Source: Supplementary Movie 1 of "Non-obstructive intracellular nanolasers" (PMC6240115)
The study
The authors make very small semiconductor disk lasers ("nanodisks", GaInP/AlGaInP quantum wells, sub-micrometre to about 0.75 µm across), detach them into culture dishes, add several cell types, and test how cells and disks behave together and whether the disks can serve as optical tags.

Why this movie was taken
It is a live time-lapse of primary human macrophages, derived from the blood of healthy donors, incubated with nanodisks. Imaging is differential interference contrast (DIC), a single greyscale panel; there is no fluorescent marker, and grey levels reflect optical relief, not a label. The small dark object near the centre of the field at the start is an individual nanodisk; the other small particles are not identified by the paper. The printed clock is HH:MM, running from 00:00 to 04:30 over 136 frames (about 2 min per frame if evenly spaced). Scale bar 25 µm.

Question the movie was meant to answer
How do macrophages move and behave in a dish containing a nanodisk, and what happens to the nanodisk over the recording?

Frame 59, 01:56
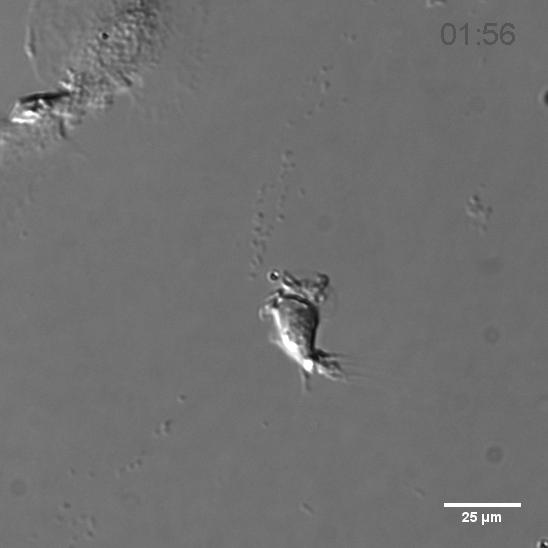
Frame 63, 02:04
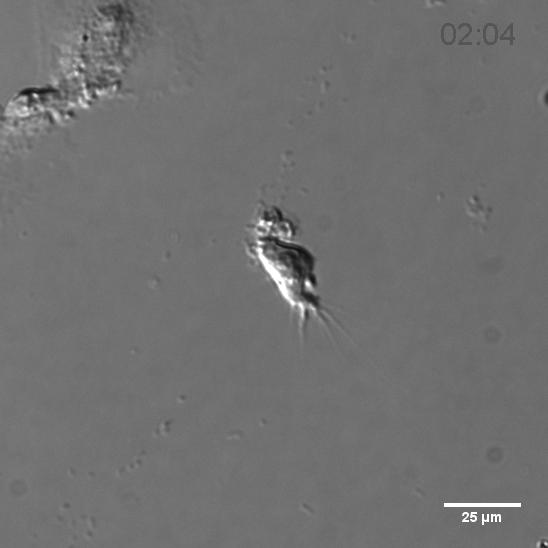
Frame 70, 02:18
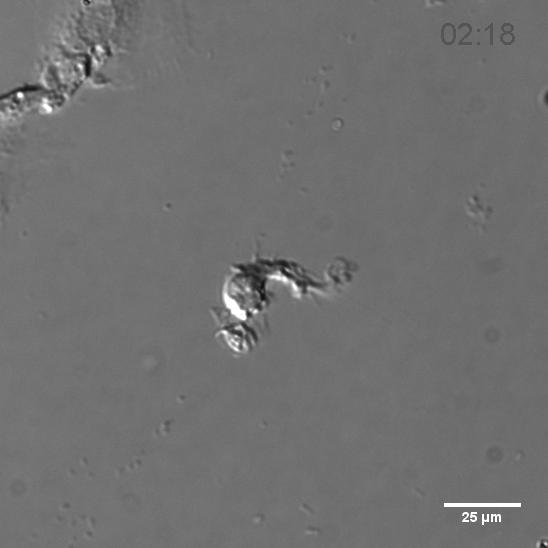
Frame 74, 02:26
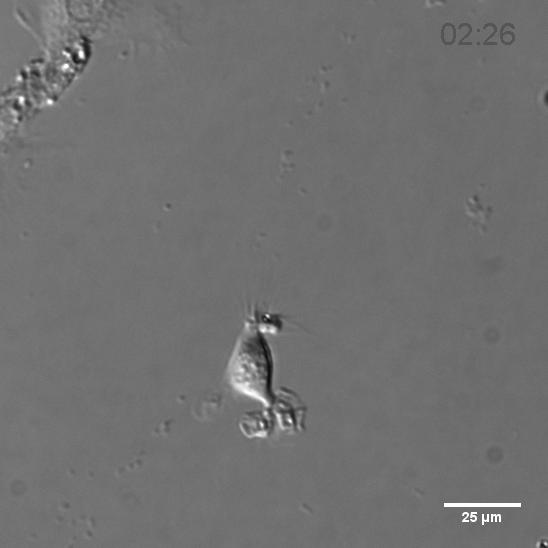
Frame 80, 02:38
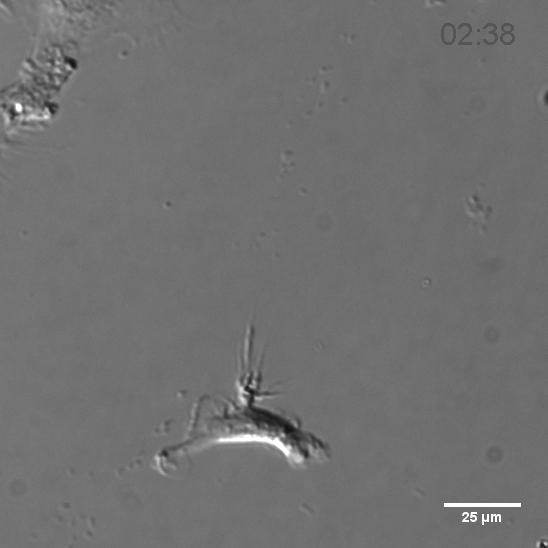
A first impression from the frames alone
The compact macrophage may be following residue trails rather than seeking the nanodisk. Seen: the nanodisk lies at the end of a dotted track. After contact the cell sends its front along that track (02:02-02:10). It then reverses, reaches the only other obvious dotted track by about 02:34, and travels roughly along it to the border (02:38-03:14). Dots are lost where it passes. Inference: adhesive or membranous residue could guide the cell, with the disk picked up only because it sits on a trail. This gives the late turn to the disk an explanation that needs no disk attractant. Against it, the cell left the first track part-way along, and this is one cell with two tracks, so chance alignment remains possible.

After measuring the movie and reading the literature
Macrophage clears dotted residue; trail-following not shown
One crawling human macrophage removed 34 of the 38 small surface dots it passed over, including much of two dotted trails, but its path does not show that the trails steered it.

The test the guidance claim needs, many cells on mapped, randomised or cleaned residue, cannot be run: there is one cell, one movie and two tracks.

The first reader saw a compact macrophage contact a nanodisk beside a dotted track, push up that track, reverse, and reach a second track on its way out. Those events are in the movie. Both tracks exist from the first frame; the disk lies about 4 um beside the end of the first.

The firmest result is dot loss. Of 38 dots this cell swept, 34 were lost, against 2 of 34 it never covered, and no new dots appeared in its path. Dust, a rod-like particle and the unswept part of track 1 remain, so focus or drift does not explain it. Isolated dots and a loose cluster went as well as trail dots. Uptake is likely but untested: one dot was shifted and others survived brief touches. Nor is clearing shown for macrophages generally: two dots in the large flat cell's area were visible again after it left.

Guidance is weak. The cell left 17 of 32 track-1 dots unswept. It reached track 2 with two opposed arms, and its centroid stayed 11-15 um off for about 24 minutes. Some headings matched the track axis (131 and 143 versus 144 degrees), but a middle leg at 175 degrees cut across. Overall headings pointed to the nearest dot no more than with randomised maps (0.25 versus 0.19, p=0.35). That test does detect dots laid along the path; after contact alone it gives p=0.11 from nine steps, so modest following is not excluded. A finer test found that new protrusions captured 31 dots against 13.6 expected (p about 0.01), clearest for isolated dots and the cluster; neither track alone was significant (p=0.13, 0.22), and a narrower ring gave p=0.095. It is a post hoc lead for short-range sensing.

The simplest account is an exploratory macrophage clearing what it covers, the disk included. The movie cannot separate attraction to the disk from attraction to the trail end. The turn does not require a disk attractant, nor a trail attractant.

I found no mention of the dots in the paper. Nearest in print, cancer cells follow and engulf exosome deposits within minutes (PMC7190671); macrophages, unlike monocytes, showed no chemotaxis to neutrophil trails (PMC7806483).

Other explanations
A. Short-range sensing: protrusions biased to deposits within about 5 um, without trail-following. About 20%. For: 31 dots entered newly gained area within 4.8 um of the edge versus 13.6 expected, ratio 2.28, null median 1.13-1.16, p=0.007-0.012; 7.6 um ring p=0.012. Against: one cell, autocorrelated, post hoc; 2.9 um ring p=0.095; f59-98 alone p=0.043-0.055, and 0.20 for the 2.9 um ring. By group: isolated dots p=0.002 (n=3; 0.056 at step 2), cluster p=0.016 (0.21 at step 2), track 1 p=0.13, track 2 p=0.22, both p=0.09. The mask could also spill onto dots.
B. Trail guidance as proposed. About 10%. For: all 9 track-2 dots swept (rotating the sweep about the disk p=0.02; both tracks plus cluster p=0.03); the front ran up track 1; headings of 131 and 143 deg are close to the track-2 axis of 144. Against: rotations overlap and the layout was chosen after seeing the path; most of track 1 was left; a 175 deg leg cuts across; the heading test is not significant. The needed tests (many cells, randomised or cleaned residue) cannot be run here.
C. Disk attraction. About 5%. The turn at f56-61 fits, but disk and trail end lie about 4 um apart, so this movie cannot separate them.
D. Focus, drift or splice artefact for dot loss: rejected. Unswept dots, dust rings and the rod at (306,507) stay.

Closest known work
Nearest: PMC7190671 (opened by passages): HT1080 cells protrude to, migrate along and engulf exosome deposits, sometimes in linear trails; internalization 1-20 min (median 6) after filopodial contact. Same: contact with and loss of deposits over minutes. Differs: cancer cells, labelled deposits, 186 cells; here unlabelled dots, one macrophage, no path-following shown. What is left as new is only that a human macrophage strips unidentified dot trails in DIC.
PMC8257581 (opened by passages): cells leave lasting footprints that bias later movement on patterned surfaces; there the footprint persists, here the trail is erased.
PMC7806483 (opened by passages): neutrophil-derived trails attract monocytes and are taken up, but macrophages showed no chemotaxis to them; weighs against trail attraction.
PMC9023195 (opened by passages): review; migrasomes left by one cell can be taken up by surrounding cells.
PMC6750930 (opened by passages): macrophages leave ~30 nm adherent membrane particles; also cites larger light-visible trails from fibroblasts. Possible origin of the dots, untested here.
PMC9786993, PMC11473597, PMC9091308, PMC10585809: abstracts only.

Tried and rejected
Rotating/mirroring the sweep about the disk gave p=0.03, but it is post hoc and non-independent. A first mask joined trail dots to the cell and gave false early contact at f60 for higher dots; replaced by a two-background subtraction. A check printed no numbers; its tests were rerun in a check. Reading every lost dot as engulfed was dropped after dots 73, 75 and 77 were followed; the track of dot 73 after f85 is too weak (about 0.66) to call it drifting. Macrophages in general clear dots: not claimed, since dots under the flat cell were seen again. New deposits by the compact cell: none found.

